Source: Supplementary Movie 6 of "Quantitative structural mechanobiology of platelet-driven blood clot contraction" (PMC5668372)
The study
The authors make clots from human platelet-rich plasma from healthy donors, started with calcium and thrombin on a glass-bottom dish. They film them by confocal microscopy to study how single platelets, small platelet aggregates and fibrin fibres behave during clot contraction.

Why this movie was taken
It is the second example of a process also filmed in Supplementary Movie 5, showing neighbouring platelets attached to a fibrin network. Platelets are green (calcein) and fibrin is red (Alexa Fluor 594-labelled fibrinogen); yellow or orange is where the two signals overlap in the image. It is a single merged-colour panel, with no clock or scale bar visible in the frames supplied. No inhibitor is mentioned for this movie. In the study, z-stacks were taken repeatedly over 30 to 50 min with a 40x objective; the frame interval and exact time span of this movie are not stated, nor is whether each frame is one slice or a projection.

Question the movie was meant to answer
Do the positions, sizes and arrangement of fibre-attached platelets, and of the fibres around them, change over time, and if so how?

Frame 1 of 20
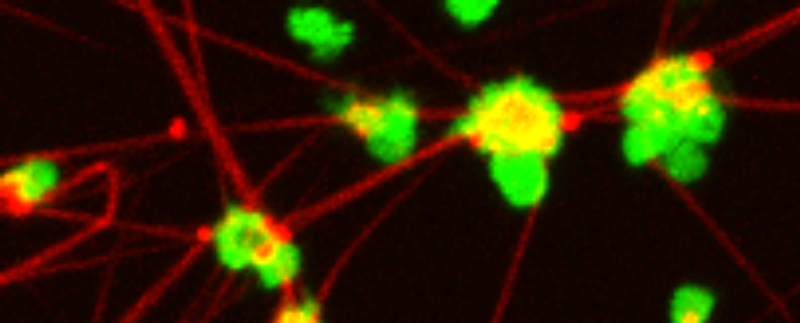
Activated human platelets are held in a fibrin mesh, the two working parts of a contracting clot. Thrombin does both jobs at the start: it converts fibrinogen into fibrin fibres and activates platelets. From other work, activated platelets grip fibrin through integrin αIIbβ3, extend filopodia along fibres and pull with actomyosin, drawing in fibrin and compacting the clot. The movie tests whether neighbouring platelets on shared fibres move, cluster or rearrange the mesh around them.

Here the network has already formed, and platelets sit singly or in small aggregates, mostly where fibres meet. The platelets retain calcein, so their membranes are largely intact. Several fibres converge on the lower-left pair, and a fibre bundle links it to the large central aggregate, which is connected in turn to the multi-lobed aggregate beside it, giving a path for force between them. Most fibres run straight, consistent with tension, but one near the leftmost platelet is sharply bent and probably slack locally. Dense fibrin spots at platelet edges and fibrin signal overlapping platelet bodies suggest that fibrin has already been gathered, although overlap could also come from fibres above or below. Two platelets at the top show no clear attachment. One frame cannot show whether pulling is under way.

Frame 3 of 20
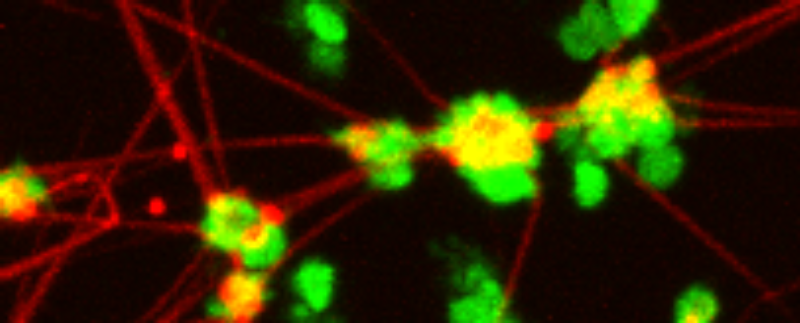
The platelets are now pulling the network in: attached neighbours move closer together, which a uniform drift of the field could not produce. The multi-lobed aggregate closes on the central aggregate as the fibrin bundle between them shortens. The central aggregate in turn approaches the small platelet on its other side, with calcein signal now almost bridging their gap, probably a cell extension. The lower-left pair also draws in the platelet below it. These steps build up over both intervals, as expected if actomyosin reels in fibrin hand over hand, although shortening by fibre recoil is also possible.

The hanging platelet flattens against the central aggregate, suggesting local compaction. Mechanics remain uneven, however. The kinked fibre near the leftmost platelet stays bent, and a diagonal fibre shifts away from the lower-left pair, probably pulled from elsewhere or released. Platelets newly visible at the edges, and one now separate beneath the multi-lobed aggregate, may be loosely held or moving through the focal plane.

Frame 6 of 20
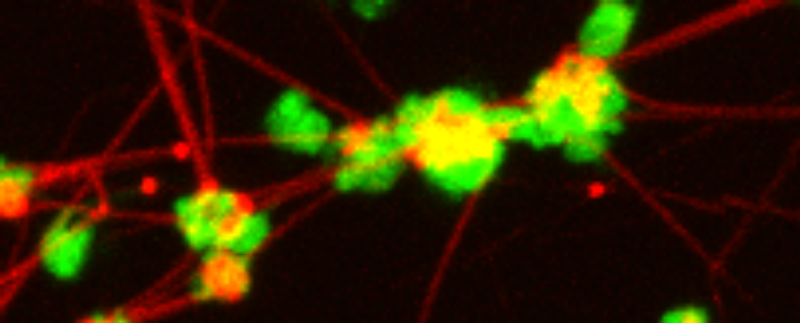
The platelets are merging into a continuous contractile chain. The small platelet now abuts the central aggregate, so their earlier bridge has shortened into contact. On the other side, the loose platelet beneath the multi-lobed aggregate apparently moves into the gap, then spans it as a calcein-filled bridge. That adds a cellular link beside the fibrin bundle, and the dense fibrin spot there becomes overlapped by platelet signal. Both aggregates round up: the hanging platelet narrows to a point along its fibre, then is drawn in, probably by actomyosin tension and adhesion between cells.

The pull also reaches the mesh. The fibre junction beyond the multi-lobed aggregate moves toward it, and two fibres on its outer side now converge into one strand, consistent with bundling. The loop near the leftmost platelet collapses, so its slack is probably being taken up. The lower-left pair gains little on the chain, as expected if opposing fibres hold it. Unattached platelets come and go, probably diffusing or changing focal plane.

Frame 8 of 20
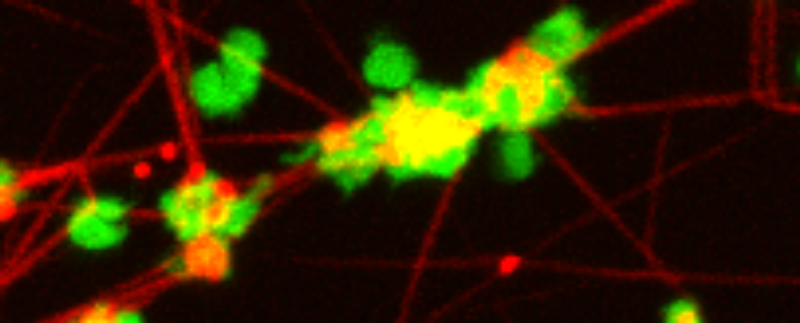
The chain is now pulling in a wider region of the mesh. The multi-lobed aggregate keeps closing on the central one in both steps, and their thin cellular bridge becomes a short, broad neck. On its outer side, the curved fibre straightens, so its slack has been taken up. The fibre junction beyond moves inward about as far as the aggregate does, and a fibre bundle from outside the field is drawn in, bent where the straightened fibre joins it. The platelet at the lower edge barely shifts, so this is not simple drift.

Toward the lower-left pair, the small platelet extends a thin process, and the pair sends one along the shared fibre bundle. These are probably filopodia seeking new grip. That gap shortens only slightly, so the pair still seems held by opposing fibres. Rounded platelets nearby shift erratically or separate from the chain, as expected without firm attachment, although focus changes may contribute.

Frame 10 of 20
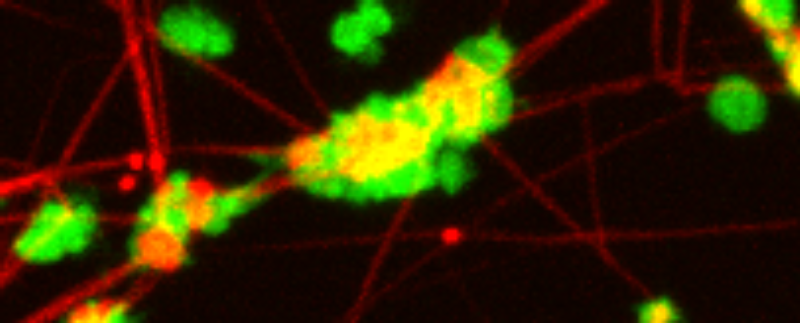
The chain is compacting into a single mass and drawing in mesh from farther away. The neck between the central and multi-lobed aggregates broadens until their cell bodies meet along a wide front, and the platelet hanging beneath tucks into the notch between them. The outer tip platelet is also pulled in tighter, as expected if actomyosin tension shortens the whole contact.

Beyond the multi-lobed aggregate, the bent junction where the outside bundle joins moves inward by more than the aggregate itself does, so fibrin is being taken up or recoiling rather than just carried along. Fibre crossings below the chain rise toward it too, tilting a long fibre that had run nearly level. A fibrin-rich aggregate enters beyond the junction, probably hauled in by the same network.

The lower-left pair shifts away from the chain, but the chain follows by slightly more, and the pair's process thickens along their shared bundle, nearly closing the gap. The fibrin-rich platelet below, until recently separate, now stays docked against the pair as a third cell. Some shared movement may be drift, but its unevenness shows real convergence. Rounded platelets above the chain still wander independently.

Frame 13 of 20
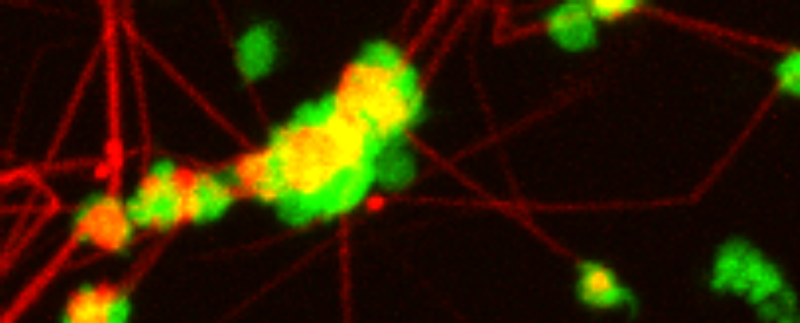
The chain recruits the lower-left pair while the fibrin-rich platelet docked beneath it is pulled the other way. The pair barely moves as its extension shortens into contact with the chain. The docked platelet shifts outward, leaving only a narrow join and coming into line with pair and chain. The vertical fibre bundle that had run down the pair's edge now ends on this platelet, where another thick bundle meets it, so it probably bears their opposing pull while the chain holds the pair.

On the other side, the multi-lobed aggregate packs closer to the central one, and the bent fibre junction moves inward about twice as far as that aggregate, showing continued fibrin uptake or recoil. A fibrin-dense spot below reaches the central aggregate's edge. Its long fibre, gently curved until now, bends sharply, and its outer limb runs straight to a platelet newly in view, consistent with tension from there, although nothing visible holds the corner. A thin fibre nearby blurs toward its outer end, so it is probably slack and swinging.

The rounded platelet near the junction travels with it, so it is probably attached. The hanging platelet rounds and dims, perhaps by leaving focus.

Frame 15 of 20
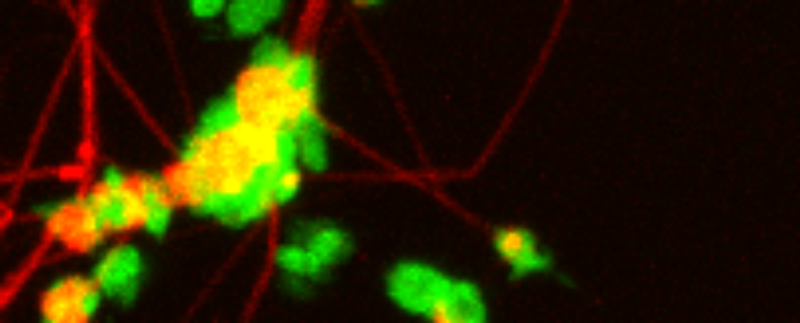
The chain is compacting along its whole length while the mesh on its outer side suddenly gives way. First, the outer platelet and the fibre bundle holding it leave view, and the fibre limb that had run straight to that platelet appears curled and smeared, as if whipping during the scan. This is probably recoil after an anchor detached or a fibre broke, though the site is not visible. That fibre then runs straight again and out of the field, with its bend much nearer the chain, so it was probably still held outside or caught again rather than left free.

Most shortening follows this loss: the distance from the main mass to the fibrin-rich platelet beyond the pair falls about 5% in the first step and 18% in the second. That platelet closes up on the pair again, so their stretched join was temporary. The multi-lobed aggregate packs in and swings around the central one, while the parallel fibres beyond it merge into one thick bundle. The fibrin-dense spot, previously at the central aggregate's edge, is now overlapped by calcein, consistent with platelets gathering it in. The hanging platelet flattens alongside. The tethered platelet at the lower edge largely travels with the chain, so part of the shift is shared.

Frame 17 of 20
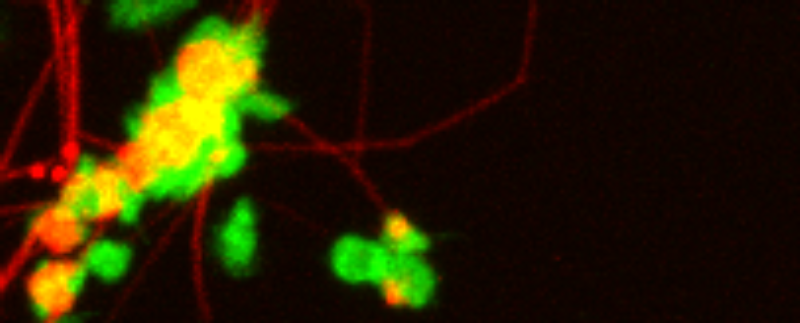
The chain now works mainly by hauling in what is attached to it, since its core barely shortens. The distant platelet at the end of a single fibre moves in about twice as far as the central aggregate, so their tether shortens, and it ends up against a two-platelet aggregate that travels nearly with the chain. Meanwhile the platelet flattened against the mass swings outward and lies along that tether, probably gripping and reeling it in, although passive alignment or fibre recoil would also fit.

The mass also closes on the lower-left pair, and the fibrin-rich platelet beyond the pair nearly meets the next platelet along, which moves up toward it. Because movement is greatest on the open side and least here, drift alone cannot explain it; the denser mesh probably anchors this end. A diagonal fibre that fed the chain now apparently runs beside the neighbouring vertical fibre before turning inward, consistent with bundling. On the open side, a fibre gains a second bend, so load there is probably uneven.

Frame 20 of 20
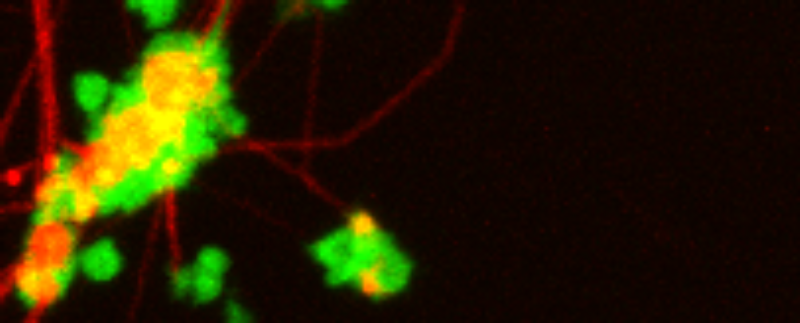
The chain now packs against its anchored end, and the mesh folds in behind it. The main mass moves about twice as far as the fibrin-rich platelet beyond the lower-left pair, which is squeezed against the next platelet, so the once-separate cells form one continuous column. The pair reaches the vertical fibres, whose strands merge, and begins to overlap their dense fibrin spots, consistent with bundling and gathering.

On the open side, both bends of the long fibre move in farther than the mass, the outer one most sharply at the end, so slack fibrin is still being taken up or is recoiling. The platelet lying along the tether retracts to a stub, and the tether now appears to join this fibre, possibly by zippering. Its end platelet only keeps pace with the mass, which weakens my suggestion of continued reeling there. That platelet does pack into its neighbours, making a rounder secondary aggregate, probably by local contraction. Contraction thus continues to the last frame.

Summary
Thrombin-activated platelets and fibrin form a contractile network: from other work, platelets grip fibrin through αIIbβ3 and pull with actomyosin. No time scale is given, so times are frame numbers. At frame 1, platelets and small aggregates sat apart on mostly straight fibres. By frame 6, the small platelet abutted the central aggregate, and a calcein-filled bridge linked that aggregate to the multi-lobed one. By frame 10, the bridge was a broad front and distant mesh was moving inward. By frame 13, the chain had gripped the lower-left pair, while the fibrin-rich platelet docked beneath that pair was drawn the other way. Around frames 14 to 15, an outer fibre whipped and its anchor left view, after which the chain shortened strongly toward the denser mesh. By frame 20, it was one compact column, with merged fibres at its anchored end and bent fibres trailing from its open side. A secondary aggregate had also packed together. The central-to-multi-lobed spacing roughly halved, and the central-to-pair spacing fell to about a third. Contraction had not visibly stopped.

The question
Yes, positions and arrangement clearly change, and aggregates grow. Attached platelets converge along shared fibres (frames 1, 6, 10), and their unequal displacements rule out uniform drift as the sole cause. Aggregates grow by merging; shrinkage of individual platelets is not shown. Separate clusters become a chain, then a column (frames 15, 20). Fibres shorten between platelets, bend, merge into bundles and increasingly overlap platelet signal, consistent with gathering. The movie answers clearly for position and arrangement, but partly for size and mechanism: focus and projection affect apparent size and overlap, without an inhibitor active pulling is inferred, and without a time scale rates cannot be given.

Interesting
First, strong shortening follows the whipping fibre and lost anchor (frames 14 to 15): the distance from the main mass to the fibrin-rich platelet falls about 18% in one frame. Opposing tension may have restrained the chain until a fibre broke or detached, although the whipped fibre is straight again by frame 15, so it was not left free. I am moderately sure of the recoil, less of the cause. Laser-cutting one fibre, with and without blebbistatin, would separate stored elastic tension from active pulling.

Second, calcein-filled processes span gaps before platelets merge (frames 3 to 10), so platelets may pull on each other as well as on fibrin. The bridges are clear; their load-bearing is a guess. Actin and membrane labels, with cutting of the bridge or the adjacent fibre, would test it.

Third, neighbouring platelets differ greatly in fibrin signal: fibrin-rich ones sit at fibre junctions, while several calcein-only ones wander. This could reflect different activation or attachment, or simply different focal depth. Confidence is low to moderate. Tracking single platelets in three dimensions with labels for active αIIbβ3 and phosphatidylserine would distinguish these.

